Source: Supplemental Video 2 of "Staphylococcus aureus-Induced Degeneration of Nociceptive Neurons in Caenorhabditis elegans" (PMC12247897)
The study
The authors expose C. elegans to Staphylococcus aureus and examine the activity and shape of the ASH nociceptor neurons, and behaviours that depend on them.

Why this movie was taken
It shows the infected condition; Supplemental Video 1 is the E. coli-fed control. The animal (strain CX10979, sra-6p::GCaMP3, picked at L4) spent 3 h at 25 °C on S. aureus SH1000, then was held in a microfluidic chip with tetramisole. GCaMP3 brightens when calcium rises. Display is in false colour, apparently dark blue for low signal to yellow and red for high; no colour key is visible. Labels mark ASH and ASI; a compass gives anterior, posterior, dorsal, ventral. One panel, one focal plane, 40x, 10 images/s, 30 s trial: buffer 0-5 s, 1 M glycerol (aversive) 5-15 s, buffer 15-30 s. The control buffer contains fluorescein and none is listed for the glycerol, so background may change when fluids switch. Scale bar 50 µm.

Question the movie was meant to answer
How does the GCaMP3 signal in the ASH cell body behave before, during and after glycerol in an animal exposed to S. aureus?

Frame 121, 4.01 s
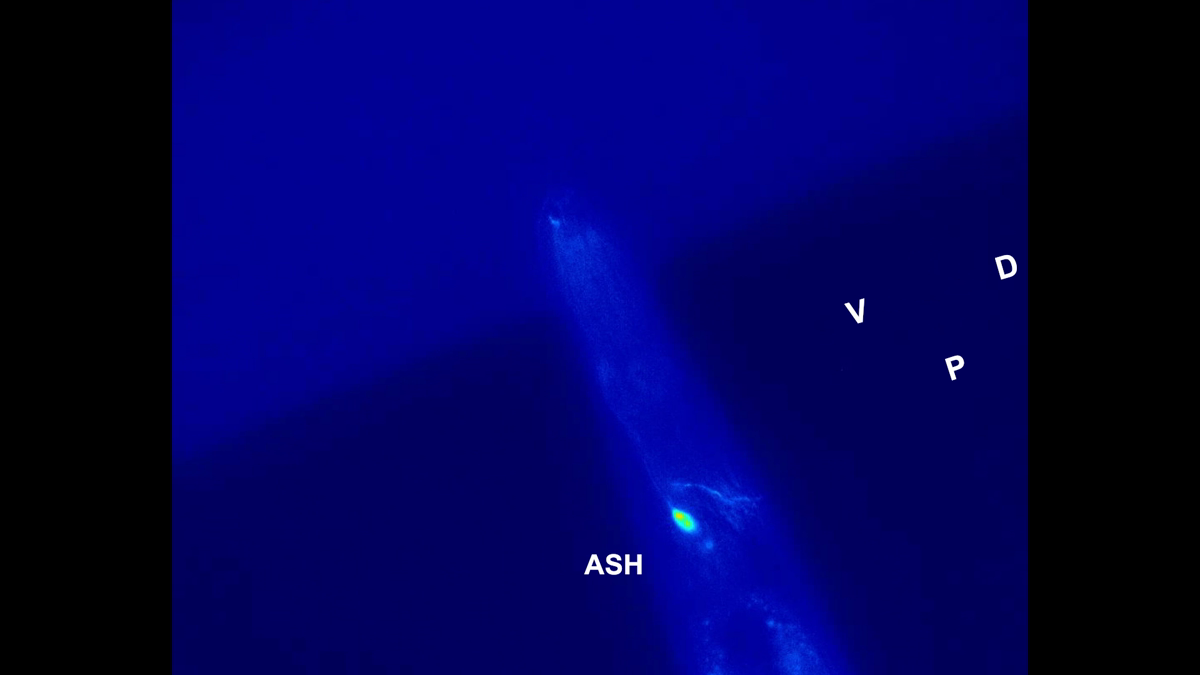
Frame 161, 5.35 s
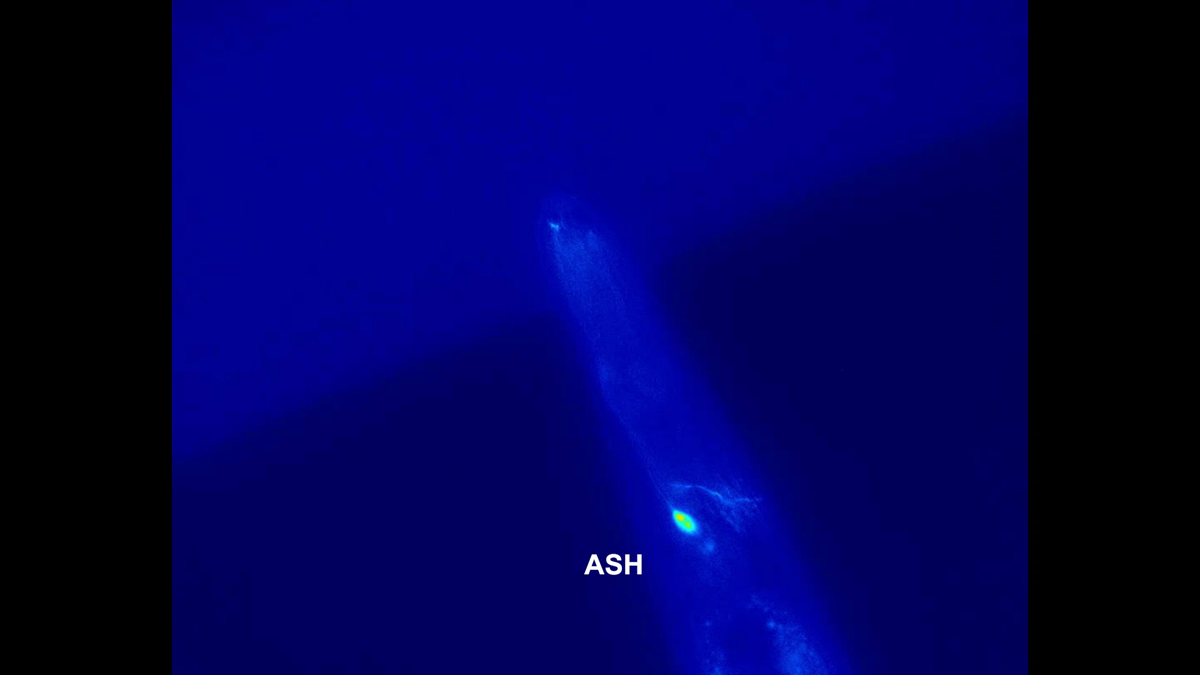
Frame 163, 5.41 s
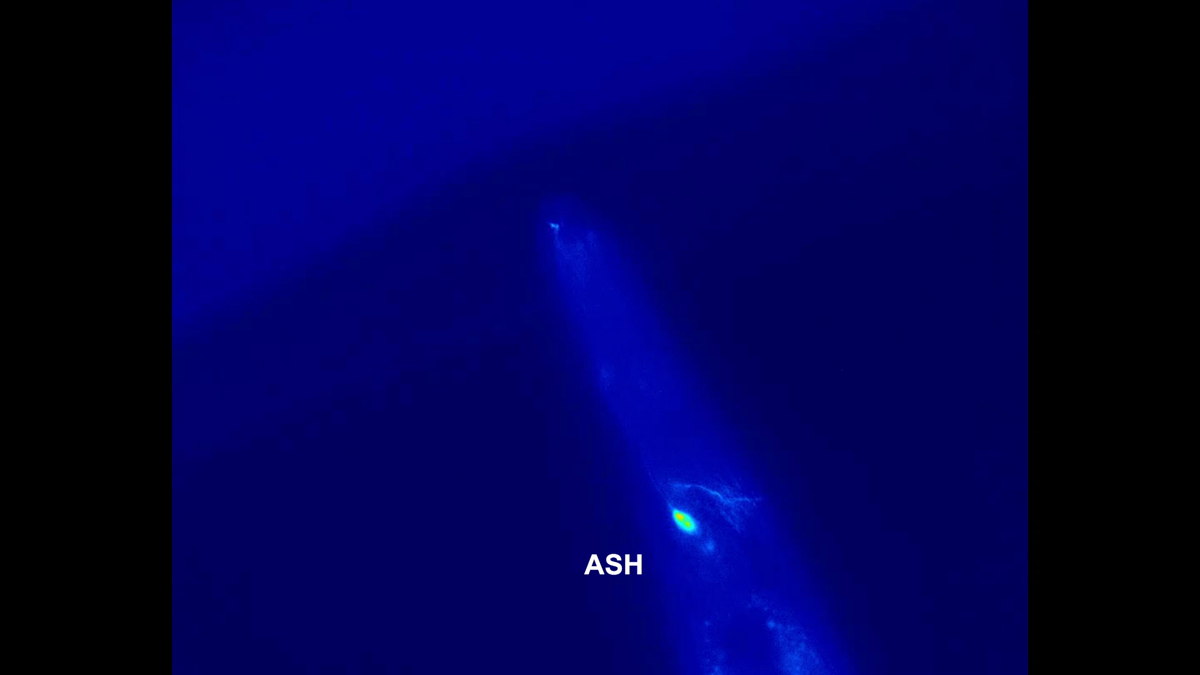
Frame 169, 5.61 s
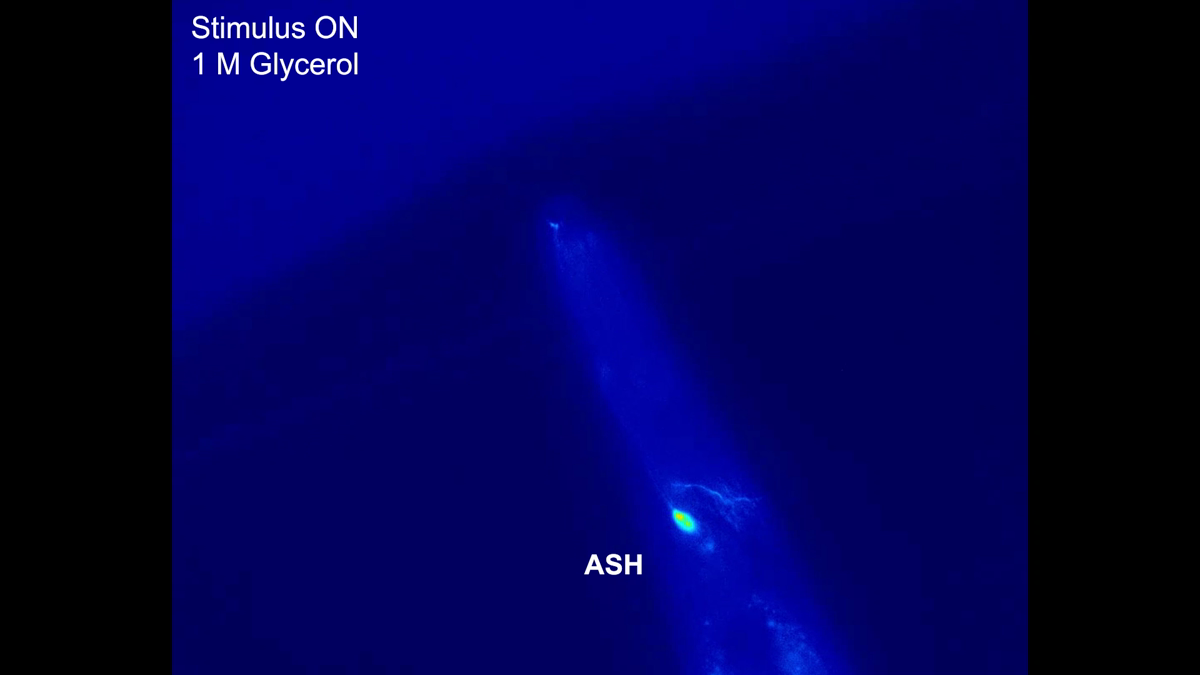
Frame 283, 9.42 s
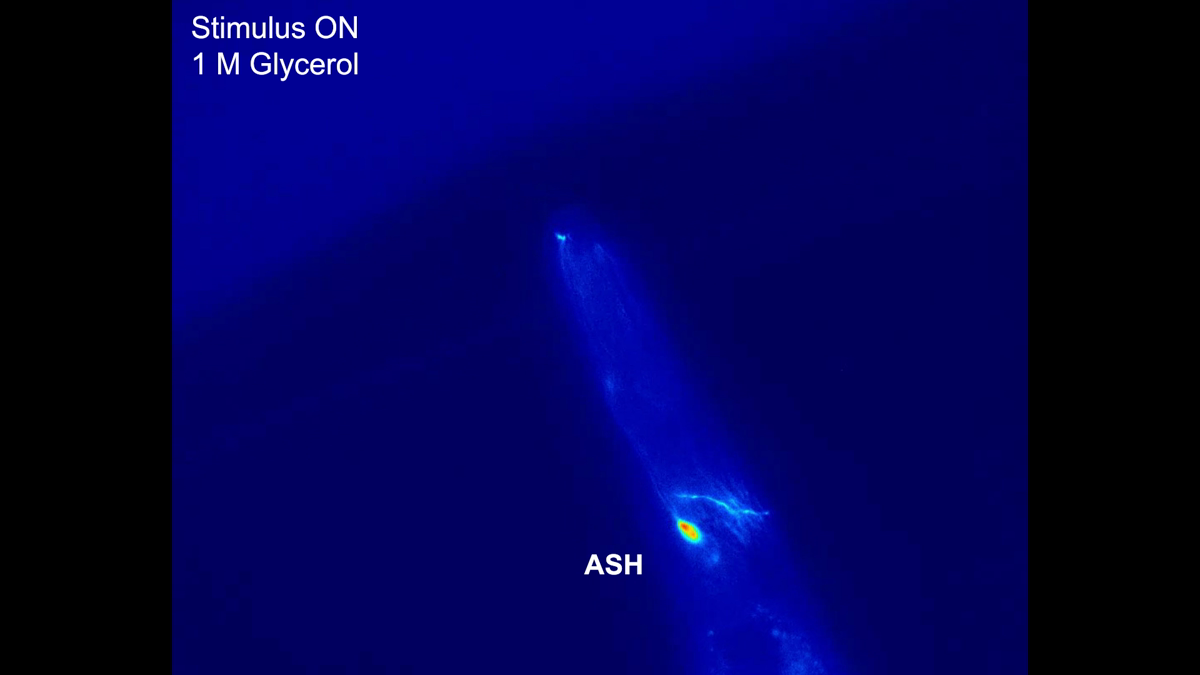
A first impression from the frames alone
Nerve-ring process brightens before the soma. Seen: the process is already a little brighter at 6.85 s, when the soma is at its lowest, and clearly brighter by 7.68 s, before the head slides at about 8.2 s. Known: the axon lies in the nerve ring and a thin process fills with calcium faster than a soma. Inference: axonal output may begin during the somatic lag, so somatic latency would overstate the delay in signalling. Known, and not raised in the notes: sra-6 is also expressed in PVQ, whose axon reaches the nerve ring, so ownership of this process is not proven. If it belongs to PVQ or ASI, the early rise would be a different cell's response.

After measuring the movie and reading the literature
Pain neuron's likely axon responds before its cell body
In the one S. aureus-fed worm filmed, a nerve-ring fibre that is probably the axon of the ASH pain-sensing neuron brightens with calcium well before the cell body does, and the one uninfected control worm shows a shorter lead in the same direction.

Two needed tests could not be run: the fibre was not traced to its soma, and there is no calcium-insensitive reference. There is one animal per condition.

ASH is a pain-sensing neuron with a dendrite at the nose and an axon in the nerve ring. The study measures its soma. The first reader saw a nerve-ring process brighten before the soma.

That order is there. In the infected animal, fluid switches at 5.4-5.5 s. All three process segments reach half-rise before the soma: 7.2, 7.3 and 8.5 s by contrast, or 7.8, 8.1 and 8.8 s by raw brightness, against 10.0 s. Soma-edge pixels of similar starting brightness, in raw colour without registration, rise later and less. Movement is at most 0.7 px before 7.6 s, and soma-edge and granule sharpness are steady.

The first moment is less certain. The onset lead is 0.2-0.7 s for the ventral and middle segments. The ventral segment sharpens at about 6.4 s, and the distal segment starts after the soma. The soma core bottoms near 5.8 s, largely from background loss, rather than at 6.85 s.

The E. coli control shows a shorter lead in half-rise: 6.3 s by contrast or 6.75 s raw, against 8.0 s in unclipped soma-edge pixels; the clipped core gives 6.88 s, a lower bound. It shows no onset lead. So half-rise order holds in 2 of 2 animals and onset order in 1 of 2; infection is not required.

The likeliest account is a thin axon that follows calcium faster than a bulky soma. The process also falls first, and the infected soma trace resembles a leaky integral of the process with a 4-6 s time constant. This is inference. The dendrite, also thin, half-rises with the soma, so geometry may not be the whole story. Ownership is inferred too: contralateral ASH, ASI or PVQ remain possible. An earlier ASH study places ASI and PVQ axons posterior, without a significant VGLUT-pH response to NaCl, and states that calcium was faster in axon than soma.

The source paper plots soma signals (Fig. 1; Supplemental Fig. 1) and no compartment timing in Figs 2-3 or Supplemental Fig. 2. The phenomenon is known in kind; this adds one infected and one control example. Infection sparing the axon's onset stays possible but weak: by threshold the infected process is late as well, and it rises more slowly. Measuring the process in the authors' 13 and 11 recordings would test it. Calcium in the process does not show transmitter release.

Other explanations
1) Another cell: contralateral ASH, ASI or PVQ (about 0.15). FOR: sra-6 also marks ASI and PVQ; the movie's ASI label sits beside the process; no trace to the soma; the distal segment behaves differently. AGAINST: the posterior blob crosses 4 SD only at 7.62 s; PVQ/ASI axons gave no significant VGLUT-pH response to NaCl in PMC5705214, though that is neither glycerol nor calcium.

2) Focus change for the whole effect (about 0.07). FOR: the ventral segment narrows; the wide box at the middle process is flat until 6.7 s; the head moves up to 1.4 px in 7.6-8.2 s. AGAINST: middle width, soma edge and granules steady; both wide boxes still half-rise before the soma (8.29/8.69 vs 9.96 s); same order in the control. It may produce part of the 6.0-6.5 s contrast, hence part of the fitted onset lead. A red reference could not be run.

3) Colour-map compression or clipping (about 0.04). FOR: scale only approximately linear; control core clips. AGAINST: brightness-matched raw pixels, and unclipped control soma-edge pixels at 7.95-8.02 s.

4) Fluorescein leaving at 5.4 s (about 0.02). FOR: lowers raw values. AGAINST: nearly finished by 6 s and common to matched pixels.

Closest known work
PMC5705214 (opened; eLife 2017), the nearest. SAME: ASH, sra-6p, microfluidic chip; time derivatives of ASH GCaMP3 at cell body and axon (Fig. 2-supplement 1B,C); text says calcium dynamics were faster in axon than soma; AWC synaptic calcium rose and fell faster than somatic. DIFFERENT: 500 mM NaCl, no infection; I read the legend but not the ASH axon/soma plot values. LEFT AS NEW: only the example, 1 M glycerol in one infected and one control animal, with a longer half-rise lag in the infected one.
PMC6401061 (abstract only): regenerative depolarisation in ASEL, another neuron.
PMC5138595 (abstract only): oxidative stress alters the ASH calcium peak and slope; no axon mentioned.
Searches on infection and axon-versus-soma calcium found nothing nearer.

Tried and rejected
Focus as the whole cause; fluorescein loss; colour-map bias; registration artefact (unregistered pixels). A single onset number was rejected because it depends on method. 'Fraction of own peak' from contrast alone was demoted, because flanking background rises later and caps the contrast; raw and wide-box values are now given beside it. Peak size between movies was not compared because the control soma clips. The first colour conversion did not finish and was replaced.

